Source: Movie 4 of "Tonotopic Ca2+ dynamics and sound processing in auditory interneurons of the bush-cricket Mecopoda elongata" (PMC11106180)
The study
The authors combine intracellular recording and calcium imaging in two auditory interneurons, TN-1 and ON-1, in the exposed prothoracic ganglion of the bush-cricket Mecopoda elongata, to study how they process sound.

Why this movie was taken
One live ON-1, a local neuron with a dendritic field and a separate axonal arborisation, was filled through a microelectrode with the calcium indicator Oregon Green BAPTA-1 (brighter when calcium rises). It was imaged while 20 ms, 70 dB SPL pure tones of 10, 20, 30 and 40 kHz were played. Panels, left to right: raw fluorescence (grey), merge, and DF/F (relative fluorescence change, pseudocolour; colour bar at right, no values). Labels below name the four frequencies; a circle appears to mark the tone being tested. The clock is in seconds, apparently relative to the pulse and restarting for each frequency. Camera rate 20 or 50 Hz. The white vertical bar is presumably a scale bar; its length is not given. The frames do not label which arborisation is dendritic or axonal.

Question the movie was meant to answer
Where and when does calcium change in the neuron after a tone, and does this depend on sound frequency?

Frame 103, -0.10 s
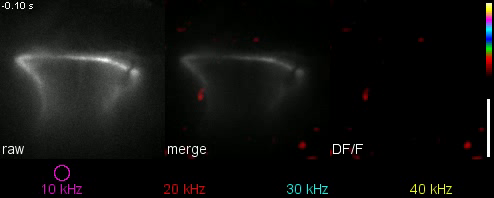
ON-1 is a local auditory interneuron whose two arborisations lie in opposite halves of the prothoracic ganglion, and here the indicator fills the thick process joining them and the curved branch on each side, which blurs as it divides into finer or deeper neurites. In bush-crickets, receptors in the foreleg ear send frequency-ordered afferents into the auditory neuropil and excite ON-1's dendrites. Its spikes then cross the midline to the axonal arborisation, where ON-1 inhibits auditory neurons of the other side. Calcium can enter the dendrites through synaptic receptors and voltage-gated channels, and the axonal terminals through channels opened by spikes. Local dendritic signals could therefore reflect which afferents are active, while axonal signals should follow spike output. The four tones test whether those patterns shift with frequency; which side is dendritic cannot be told from this frame.

The neuron is now at rest, 0.10 s before the 10 kHz pulse. DF/F is near zero along the connecting process and nearly all of both arborisations. The few weak specks lie mostly off the cell, and the one beside a side branch is probably noise where baseline fluorescence is dim. The bright raw process reflects dye content and thickness, not activity.

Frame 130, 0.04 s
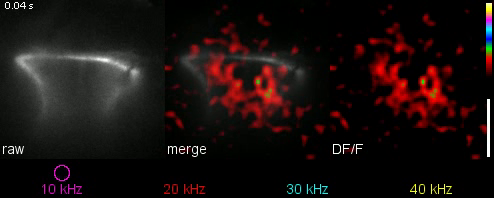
ON-1 begins to respond to the 10 kHz pulse. Weak spots medial to the two main branches appear as the tone marker fills at 0.00 s, link up at 0.02 s, and by 0.04 s calcium has risen in what are probably fine neurites on both sides of the midline. A couple of these spots are already faintly visible at −0.02 s, before any sound, so the map is probably averaged over neighbouring frames and onset cannot be timed to one frame. The few strongest spots lie just medial to the branch beside the small round swelling. Afferent input probably depolarised the dendrites and ON-1's spikes opened calcium channels in the axonal terminals. This frame cannot separate those sources or show which side led.

Most of the connecting process and both thick branches stay below the display threshold. Thin neurites have more membrane per volume, so the same influx raises their calcium further, and synapses and calcium channels may also be concentrated there. Patches just beyond the connecting process rise with the two fields, at about half their level, so they are probably dim neurites: in Mecopoda the crossing segment of ON-1 appears to lie within the dendritic tree (PMC9822282). Patches farther out are probably noise or scattered light. The speck beside the side branch faded before the pulse, supporting the earlier noise reading.

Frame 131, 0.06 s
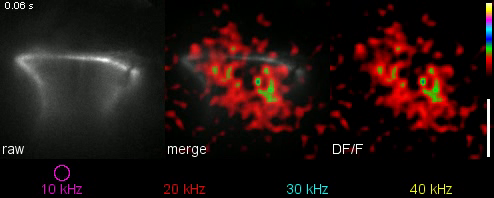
ON-1's calcium is still climbing on both sides of the midline, although the 20 ms pulse should have ended about 40 ms ago if the clock starts at sound onset. Hearing and synaptic delays shift the response later, and ON-1 probably kept firing or receiving afferent input for some of this time. The indicator also sums calcium that enters faster than the cell clears it, so a rising signal need not mean rising spike rate.

The strongest sites, on the side with the swelling, intensify in place and merge, while several spots in the opposite arborisation now reach the level only those sites had at 0.04 s. Growth at the same sites, with most of the connecting process still below threshold, favours local entry in each arborisation over calcium spreading between them.

Patches just beyond the connecting process keep growing with the response and now nearly match the opposite field, as dim neurites there would.

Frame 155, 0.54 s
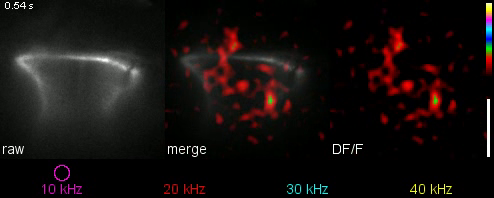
ON-1 reaches its strongest calcium response at about 0.10 to 0.12 s and then recovers, with clearance outpacing entry. Both arborisations peak within a frame or so of each other, but the swelling side stays ahead: at the peak its signal averages about one and a half times that of the opposite side and covers about twice the area at the stronger levels. The display drops weak values, which exaggerates the gap, but the difference between sides is not brief. Stronger afferent drive or denser neurites on that side could explain it. Both sides fall to half about 0.2 s after the peak, and only patches remain at 0.54 s.

The rise takes roughly a tenth of a second and the decline several tenths. Pumps, exchangers and organelles probably remove the calcium, while cell buffers and this high-affinity indicator slow the return, so the tail need not mean continued spiking. In cricket and bush-cricket omega neurons, lingering calcium is thought to open potassium channels and suppress later responses (PMC9822282); whether that happens here is untested.

A site just beyond the connecting process peaks with the others, about as strongly as the two fields, and stays elevated, strengthening the case for neurites there. The small hotspot remaining on the swelling side dims and returns between moments, so it is probably noise on residual calcium rather than renewed activity.

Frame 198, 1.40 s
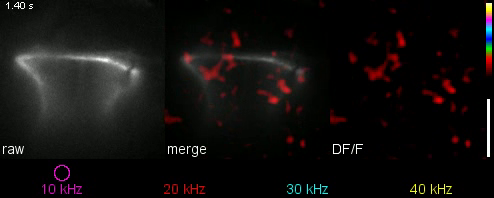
ON-1 has almost finished clearing the calcium from the 10 kHz response. Most of the remaining loss came early: by 0.68 s the joined-up signal in both arborisations had broken into weak patches. From then to 1.40 s the patches shift from moment to moment without a clear trend, so no second calcium rise is evident, though this map could miss a few spikes.

Somewhat more weak signal remains than before the pulse, mostly among the neurites. It could be a small calcium tail, as slow extrusion and release from cell buffers would give, but baseline drift or noise could look similar. The strong site on the swelling side was gone by 0.68 s and returned only weakly, which fits noise on fading calcium. The spot just beyond the connecting process keeps reappearing in place, consistent with a dim neurite, although a noise-prone patch of dim baseline could also do this.

With calcium near rest, little should carry over if the next tone follows directly.

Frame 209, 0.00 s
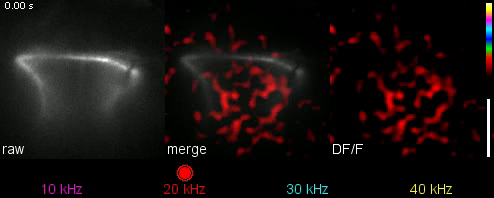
ON-1 appears to begin responding to 20 kHz: weak calcium signal emerges among its neurites on both sides of the midline, from almost none at −0.04 s. It favours the zone between the two thick branches, with the two sides nearly equal, while most of the connecting process stays below threshold. That pattern argues against a uniform lamp flicker and resembles the start of the 10 kHz response. Hearing and conduction take milliseconds, so this frame's signal is probably the start of the response blurred backward by averaging across neighbouring frames, or the exposure ran past onset. Spontaneous input or noise remains possible until the signal grows.

Late in the 10 kHz trial, a patch medial to the opposite branch strengthened, but so did one away from the cell, so drift or noise is likelier than renewed activity. The map's abrupt clearing at the clock restart probably reflects a new baseline, not sudden calcium removal, so carry-over cannot be judged from it.

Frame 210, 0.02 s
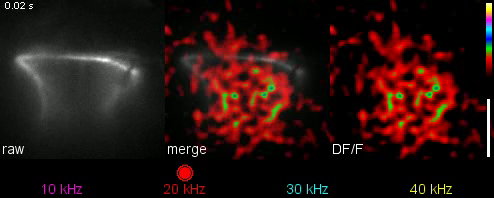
ON-1 is now clearly responding to 20 kHz: calcium climbs at the sites that were weakly active at 0.00 s, and the signal between the two side branches joins into a network. Temporal averaging would itself make a chance patch grow in place, but the whole of both fields has more than tripled since 0.00 s, far beyond the flicker before the pulse, so that first signal was probably the blurred start of the response.

The stronger sites lie on both sides of the midline, with somewhat more on the swelling side, although the two fields are equal on average. A spike could cross the connecting process in far less than a frame, so near-simultaneous rises cannot show which arborisation led.

Calcium already exceeds its level at 0.04 s after 10 kHz, and more sites are elevated. ON-1 may therefore be driven sooner or harder at 20 kHz, probably through more sensitive afferents, but trial-to-trial variation could also explain this. Much of the thick process stays below threshold, as before, while the patches beyond it strengthen with the response, probably from neurites there.

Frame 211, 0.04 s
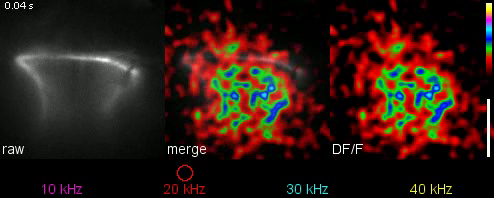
ON-1's calcium is rising steeply across both arborisations. The sites that led at 0.02 s strengthen in place, and many weaker neighbours now exceed the earlier peak level. The tone marker has switched from filled to open, so the pulse has probably just ended. Conduction delay, continuing afferent drive or spikes, and the indicator's slow summing of calcium could all carry the rise past it.

The swelling side has the larger strong zone, but on average the two fields climb in step. This suits spikes invading the axonal terminals while afferent input drives the dendrites, though spikes could also load the dendrites. Signal near the midline is only about a tenth weaker than in the fields, so scattered light or neurites there fill most of any gap and the pattern says little about spread between the sides.

At this clock time after 10 kHz, both fields were at less than a third of this level. The larger response strengthens the case for greater or earlier drive at 20 kHz, although trial variation remains possible. The site beyond the connecting process rises too, again suggesting neurites there.

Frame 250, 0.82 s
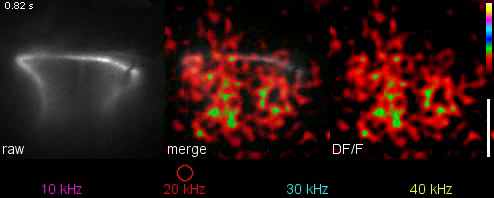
ON-1's calcium peaks at about 0.10 to 0.12 s, much higher than after 10 kHz, and then begins a slower recovery. At the peak both fields are equally strong on average and the midline nearly matches them; by 0.16 s a weaker gap separates two fields. The swelling side still holds the highest spot. The thick connecting process now shows signal along much of its length, about half the level of the fields, so it too probably gains some calcium, although its end next to the swelling stays silent.

Both fields shrink by 0.30 s and break up by 0.44 s, but at 0.82 s the opposite arborisation still holds about two-fifths of its peak and the swelling side just over a quarter. The swelling side falls to half in about 0.3 s and the opposite side in about 0.5 s, against about 0.2 s for both after 10 kHz. A larger calcium load, nearer to filling the high-affinity indicator and the pumps, would recover more slowly; the display threshold also hides the end of small responses. Longer entry or slower clearance could hold calcium in the opposite arborisation.

The site beyond the connecting process rises and falls with both fields, so it is probably neurites. One swelling-side hotspot stays in place as it fades, making my noise reading of the 10 kHz hotspot less secure if the sites match.

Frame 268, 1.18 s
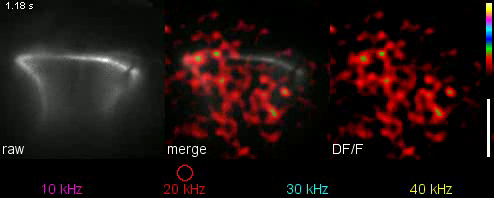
ON-1 is in the slow tail of its recovery from 20 kHz, still losing calcium but far more slowly than in the first half second. Between 0.82 and 1.18 s, the weak network across both arborisations thins into separate strands, and its brighter patches shrink to a few dots. No rise involves a whole field, so a second burst of input or spiking is not evident.

A fast fall followed by a slow tail would fit pumps removing a shrinking excess while buffers and the high-affinity indicator release bound calcium. Baseline drift could also prolong it.

The opposite arborisation holds a medial patch until about 1.12 s, though it shifts and flickers. This weakly supports the slower recovery noted there, but by 1.18 s the sides hardly differ. A dot beside the swelling-side branch keeps reappearing in place, either a neurite or a noise-prone dim spot. Signal beyond the connecting process fades too, as expected if neurites lie there.

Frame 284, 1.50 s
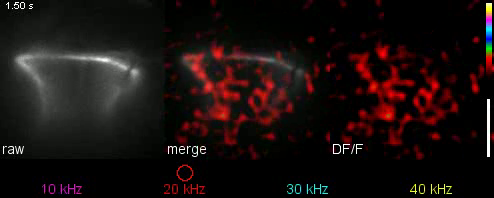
ON-1 is close to rest after 20 kHz, with its last calcium signal fading only slightly. The brighter spots present in both arborisations at 1.18 s are nearly gone by 1.50 s, leaving weak strands that mostly lie between the two thick branches and amount to roughly a tenth of the peak. Because this residue still follows the arborisations, some of it is probably calcium still being pumped out or released from buffers, though noise and baseline drift must contribute.

One spot by the swelling-side branch holds its place until about 1.34 s before merging into the weak background, which suits slow local clearance better than random flicker. The opposite arborisation thins to 1.30 s, fills in around 1.40 to 1.44 s, then thins again. The swelling side rises only slightly over the same time, and the change stays at the lowest display levels, no larger than the usual flicker, so it is not evidence of renewed spiking. Signal beyond the connecting process has largely gone, again as expected if neurites there respond with the rest of the cell.

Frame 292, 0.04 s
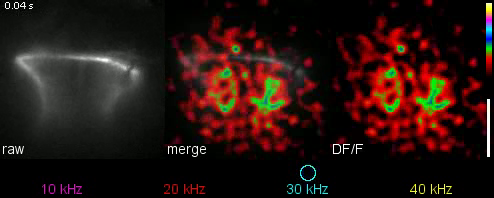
ON-1 responds to 30 kHz quickly and on both sides of the midline. Before the pulse its arborisations show only scattered specks, but by 0.02 s both fields have risen, and by 0.04 s, as the tone marker empties, the strongest sites have intensified in place. The swelling side again has the larger strong zone, although the two fields are equal on average, while the opposite field forms a looped pattern that persists as it brightens. Calcium entering a fixed set of neurites would do this, probably through afferent synapses on the dendritic side and spike-opened channels in the terminals, but so would a shared baseline image and averaging across frames.

The response is at least twice that at this time after 10 kHz but only about two-thirds of that after 20 kHz, so ON-1 is probably driven less strongly at 30 kHz than at 20 kHz, trial variation aside. No clear shift of active sites from 20 kHz is evident, though spikes invading the dendrites could mask frequency-ordered input.

The site beyond the connecting process rises strongly too, but a faint speck was there before the pulse, so dim baseline may exaggerate its DF/F.

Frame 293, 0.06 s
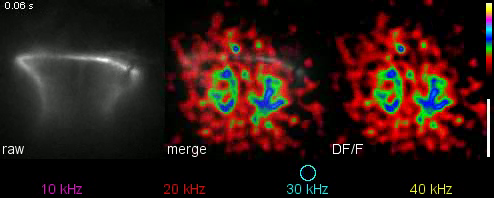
ON-1 is still gaining calcium in both arborisations, although the tone marker emptied by 0.04 s. Between 0.04 and 0.06 s the strong sites rise in place by about one display step. The swelling side keeps the larger strong zone, now a continuous branched patch, while the opposite field's loop fills in between its two strongest ends. Late spikes or lingering afferent drive probably sustain entry, and the indicator sums calcium that enters faster than it is cleared.

The two fields climb together at equal average level, and the strip between them is at about three-quarters of it. That is a modest gap, which allows separate local entry in each arborisation but also neurites or scattered light near the midline; spikes crossing the connecting process would help synchronise the sides. The response still exceeds that at this time after 10 kHz, about twofold overall, and remains about two-thirds of that after 20 kHz, so the ranking persists beyond onset. The fine shape of the loop need not trace individual neurites, because noise in a shared baseline image would also give a fixed pattern.

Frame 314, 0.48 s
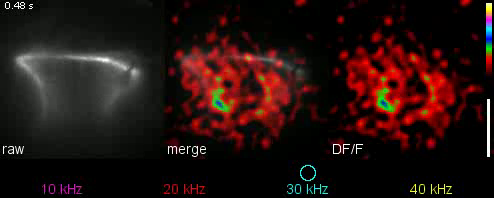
ON-1 passes its calcium peak at about 0.10 to 0.12 s, well after the tone and at about 70% of the 20 kHz peak, and is part-way through recovery by 0.48 s. The two arborisations peak together and equally, but then separate: at 0.48 s the opposite side still holds about half of its peak and the swelling side about a third. By 0.26 s the swelling side has fallen to moderate levels, while one spot in the opposite arborisation fluctuates but persists to 0.48 s.

The same order followed 20 kHz, so slower local clearance or longer entry in the opposite arborisation looks more likely than noise. A dim baseline would exaggerate the spot's height and keep it above the display threshold longer, but would not by itself slow its decay.

Moderate signal bridges the two fields at the peak, again leaving little evidence from the midline about whether calcium enters each side separately. Signal beyond the connecting process fades with the rest, again suggesting neurites there.

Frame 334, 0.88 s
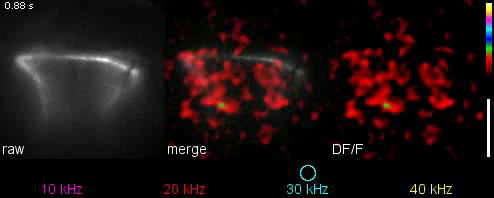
ON-1 continues to recover from 30 kHz, with calcium removal now in its slower phase. The joined network of 0.48 s breaks into patches by about 0.68 s, then thins only a little by 0.88 s. Pumps and exchangers probably work on a shrinking excess while buffers and the indicator release bound calcium. Neither field shows a sustained rise, so renewed spiking is not evident.

In the opposite arborisation, the strong curved strand contracts to a single dot by 0.62 s, which flickers and weakens but holds its place. A compact patch on the swelling side is nearly as extensive as anything in the rest of the opposite field at 0.62 to 0.68 s. Taken over the whole field, though, the opposite side still recovers more slowly: at 0.62 s it holds about two-fifths of its peak against about a quarter on the swelling side, and the difference remains when its brightest sites are left out. By 0.88 s the two have drawn closer. Slower clearance spread across the opposite neurites would explain this, while low baseline fluorescence could help keep the dot visible.

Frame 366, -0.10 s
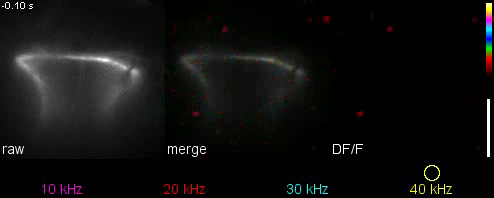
ON-1 finishes most of its recovery from 30 kHz and is then shown at rest before 40 kHz. The swelling side loses its compact patches by 0.98 s, while a curved strand in the opposite arborisation lasts a little longer before breaking up by 1.10 s. Signal partly refills on both sides at 1.30 s but thins again by 1.42 s, so it is probably noise on a small residue rather than renewed spiking.

The small site low in the opposite arborisation fluctuates in place and brightens again by 1.50 s, when its surroundings are sparse. A stronger spot near the connecting process at 1.20 s does not last. The late brightening cannot be simple clearance, so a dim, noise-prone baseline at that site is now likelier than calcium held there.

The map is nearly blank at −0.10 s, probably because a new baseline was set, so carry-over cannot be judged. If that baseline includes the pre-pulse frames, they look artificially quiet, so I gave their contrast with the late 10 kHz tail too much weight as evidence of remaining calcium.

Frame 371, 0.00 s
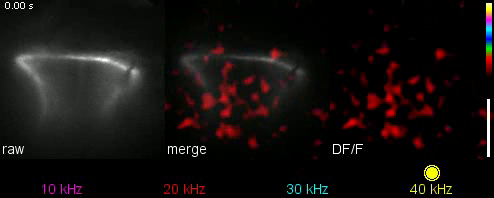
ON-1 appears to begin responding to 40 kHz, as weak calcium signal spreads through both arborisations by 0.00 s. The opposite side has about twice as much of it as the swelling side, unlike the near balance at this time after 20 kHz. All of it lies near the display threshold, so this is not yet evidence that 40 kHz afferents reach different neurites.

The first patches appear before the tone marker fills: one beside the opposite branch at −0.04 s, then several medial to it by −0.02 s. Sound cannot drive ON-1 in advance, so these are best explained by averaging across frames, which spreads a later response backward; spontaneous input, noise or a clock offset could contribute. Early signal leaked ahead of the 20 kHz tone in the same way. Growth or persistence in place over a few frames is therefore weak evidence against noise, and onset cannot be timed to a single frame.

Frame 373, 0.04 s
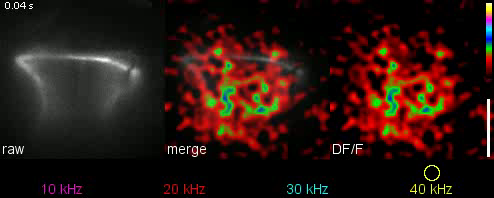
ON-1 clearly responds to 40 kHz: calcium is low but widespread in both arborisations at 0.02 s and climbs steeply by 0.04 s, as the tone marker empties. Temporal averaging could blur the onset, but a joint rise this large is well beyond the earlier flicker, so the weak signal at 0.00 s was probably mostly the start of the response. Afferent drive to the dendrites and spikes invading the terminals would explain both sides rising within a frame or two.

The response is two to three times that at 0.04 s after 10 kHz, close to that after 30 kHz, and about two-thirds of that after 20 kHz. ON-1 thus responds well from 20 to 40 kHz, fitting the broad tuning of this neuron in other bush-crickets (PMC9822282), with the strongest response so far at 20 kHz.

The opposite arborisation is now ahead by about a quarter on average and holds the larger strong zone, a winding strip medial to its branch, whereas the sides were even at 20 and 30 kHz, with the larger strong zone on the swelling side. Different afferents could shift the balance, but trial variation or baseline noise could too. Both fields keep a hotspot, so no wholesale shift of active sites is evident.

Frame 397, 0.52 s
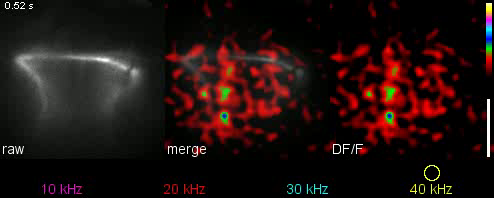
ON-1's calcium response to 40 kHz peaks at about 0.10 to 0.12 s, well after the pulse, then falls. The brightest spots of the two arborisations reach similar levels, but the opposite field as a whole stays ahead, by about a sixth at the peak. A strong band also crosses the midline, so neurites near the midline or scattered light again fill the gap.

The swelling side then falls faster, leaving the strongest core in the opposite field at 0.20 and 0.28 s. The lead widens rather than disappears: by 0.36 s the opposite side holds about half of its peak and the swelling side two-fifths of its smaller one, and by 0.52 s the opposite signal is about twice as strong. That side also kept signal longer after 20 and 30 kHz, when the two sides had peaked equally, so its slower decay does not depend on a larger peak. Local clearance, prolonged entry or dim baseline could explain it.

A small spot low in the opposite field strengthens from 0.36 to 0.52 s while its surroundings fade. Simple slow clearance cannot explain that rise, so noise in a dim patch is likelier than renewed spiking, and the similar lasting site after 30 kHz becomes weaker evidence for residual calcium.

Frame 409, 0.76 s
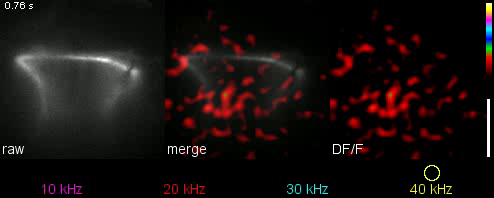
ON-1 keeps clearing the calcium left by 40 kHz, and the joined network of 0.52 s breaks into patches by about 0.64 s, as it did at a similar time after 30 kHz. Extrusion and uptake probably outpace any remaining entry, while buffers and the indicator prolong the tail.

The low spot in the opposite arborisation loses its excess by 0.60 s. So quick a rise and fall, with no matching change on the swelling side, supports the noise reading. A neighbouring site dims more gradually and shifts slightly by 0.76 s. The swelling side thins to scattered specks, about a twentieth of its peak, but a connected cluster remains medial to the opposite branch and that field keeps about a seventh. Recovery there is therefore slower across a group of neurites, though shared dim baseline could contribute.

Weak signal strengthens a little at the bend where the connecting process meets the opposite branch. The rest of that arborisation does not rise with it, so renewed spiking is unlikely, and the neuron's bright outline does not shift, so movement does not explain it either. It could be noise on calcium that clears slowly from this thick neurite; in another ON-1 from this study, the same bend kept calcium for seconds after a chirp.

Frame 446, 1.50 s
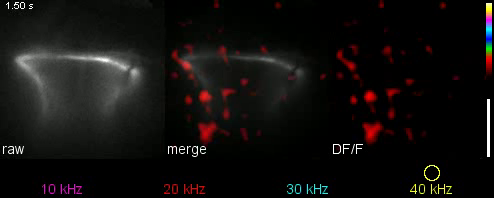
ON-1 is nearly back to rest after 40 kHz, with calcium removal now well into its slow tail. Signal fills in slightly across both arborisations at 0.88 s but has thinned by 1.00 s, too brief and weak to show renewed spiking. The swelling side is almost clear by 1.26 s, while patches remain medial to the opposite branch to 1.50 s. Those patches move between moments, so they suggest slower regional clearance or uneven baseline drift more than calcium held in particular neurites.

The low patch in the opposite arborisation appears by 1.26 s, weakens, then returns larger at 1.50 s. With its surroundings sparse, noise in a dim area is again likelier than calcium entry. The bend keeps a weak signal, about a fifth of its peak, when both fields have almost emptied. The neuron's outline has not moved, so this is probably slow clearance from a thick neurite, or noise.

Across the four tones, both arborisations respond, peak at about the same time and recover over several tenths of a second. The response is smallest at 10 kHz, largest at 20 kHz and intermediate at 30 and 40 kHz. At 10 kHz the signal also lies closer to the connecting process, with a larger share beyond it and on the swelling side. Single displayed trials do not establish a frequency map within ON-1.

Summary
ON-1 receives excitation from auditory afferents in its dendritic field and sends spikes across the midline to its axonal arborisation, where in bush-crickets it inhibits other auditory neurons. Its calcium was low before each tone in this display and rose in both arborisations after all four. It peaked at about 0.10 to 0.12 s, long after the 20 ms pulse, then fell over several tenths of a second and left weak patches up to 1.50 s. The peak was smallest at 10 kHz and largest at 20 kHz; at 30 and 40 kHz it was about two-thirds to three-quarters of the 20 kHz peak. The larger 20 kHz response also lasted longest. The thick connecting process stayed weaker than the fields, almost silent at 10 kHz and about half their level at 20 kHz. Synaptic entry and spike-opened channels probably loaded the neurites, while pumps and organelles cleared them against buffering by the cell and the indicator. These sources were not separated here.

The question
The movie answers this partly. *Where:* calcium rises in both arborisations, mainly among neurites between the two thick branches, and at a site just beyond the connecting process, where Mecopoda's ON-1 is known to branch (PMC9822282). *When:* it begins within a few hundredths of a second, peaks at 0.10 to 0.12 s and recovers over several tenths; weak signal already at or before 0.00 s shows that onset is blurred by averaging across frames. *Frequency:* strength differs as above. Position differs modestly: at 10 kHz the signal lies closer to the connecting process, the site beyond it is as strong as the opposite field, and the swelling side dominates, whereas at 20 to 40 kHz the fields are balanced or lean to the opposite side. The study's TN-1 movie also shows the 10 kHz signal displaced from that at higher tones. Active regions still overlap widely, and single displayed trials, no colour-bar values and unlabelled arborisations leave frequency mapping within the dendrites unresolved.

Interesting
1. Calcium outlasts a 20 ms pulse by several tenths of a second. It could reduce ON-1's response to following sounds, as proposed for cricket and bush-cricket omega neurons (PMC9822282). The slow signal is clear, its effect unknown, and the indicator prolongs it. Paired pulses with voltage recording, a calcium chelator and a lower-affinity indicator would test this.

2. The connecting process shows less DF/F than the fields although spikes should cross it. Its small surface-to-volume ratio or few calcium channels could explain this. It is not incapable of loading: in another ON-1 from this study, a chirp filled the process and the bend strongly, and the bend emptied over seconds. Two-photon imaging of spikes evoked by injected current, with channel blockers, could separate these explanations.

3. After 20, 30 and 40 kHz, the opposite arborisation recovered more slowly, falling to half in about 0.5, 0.4 and 0.3 s against about 0.3, 0.3 and 0.2 s on the swelling side, even when both had peaked equally. Local clearance or prolonged entry may differ there. I am moderately sure of the difference in these trials but not of its cause, because dim baseline and drift could contribute. Fitting decay times across repeated trials and animals, with identified arborisations and evoked spikes as controls, would test it.

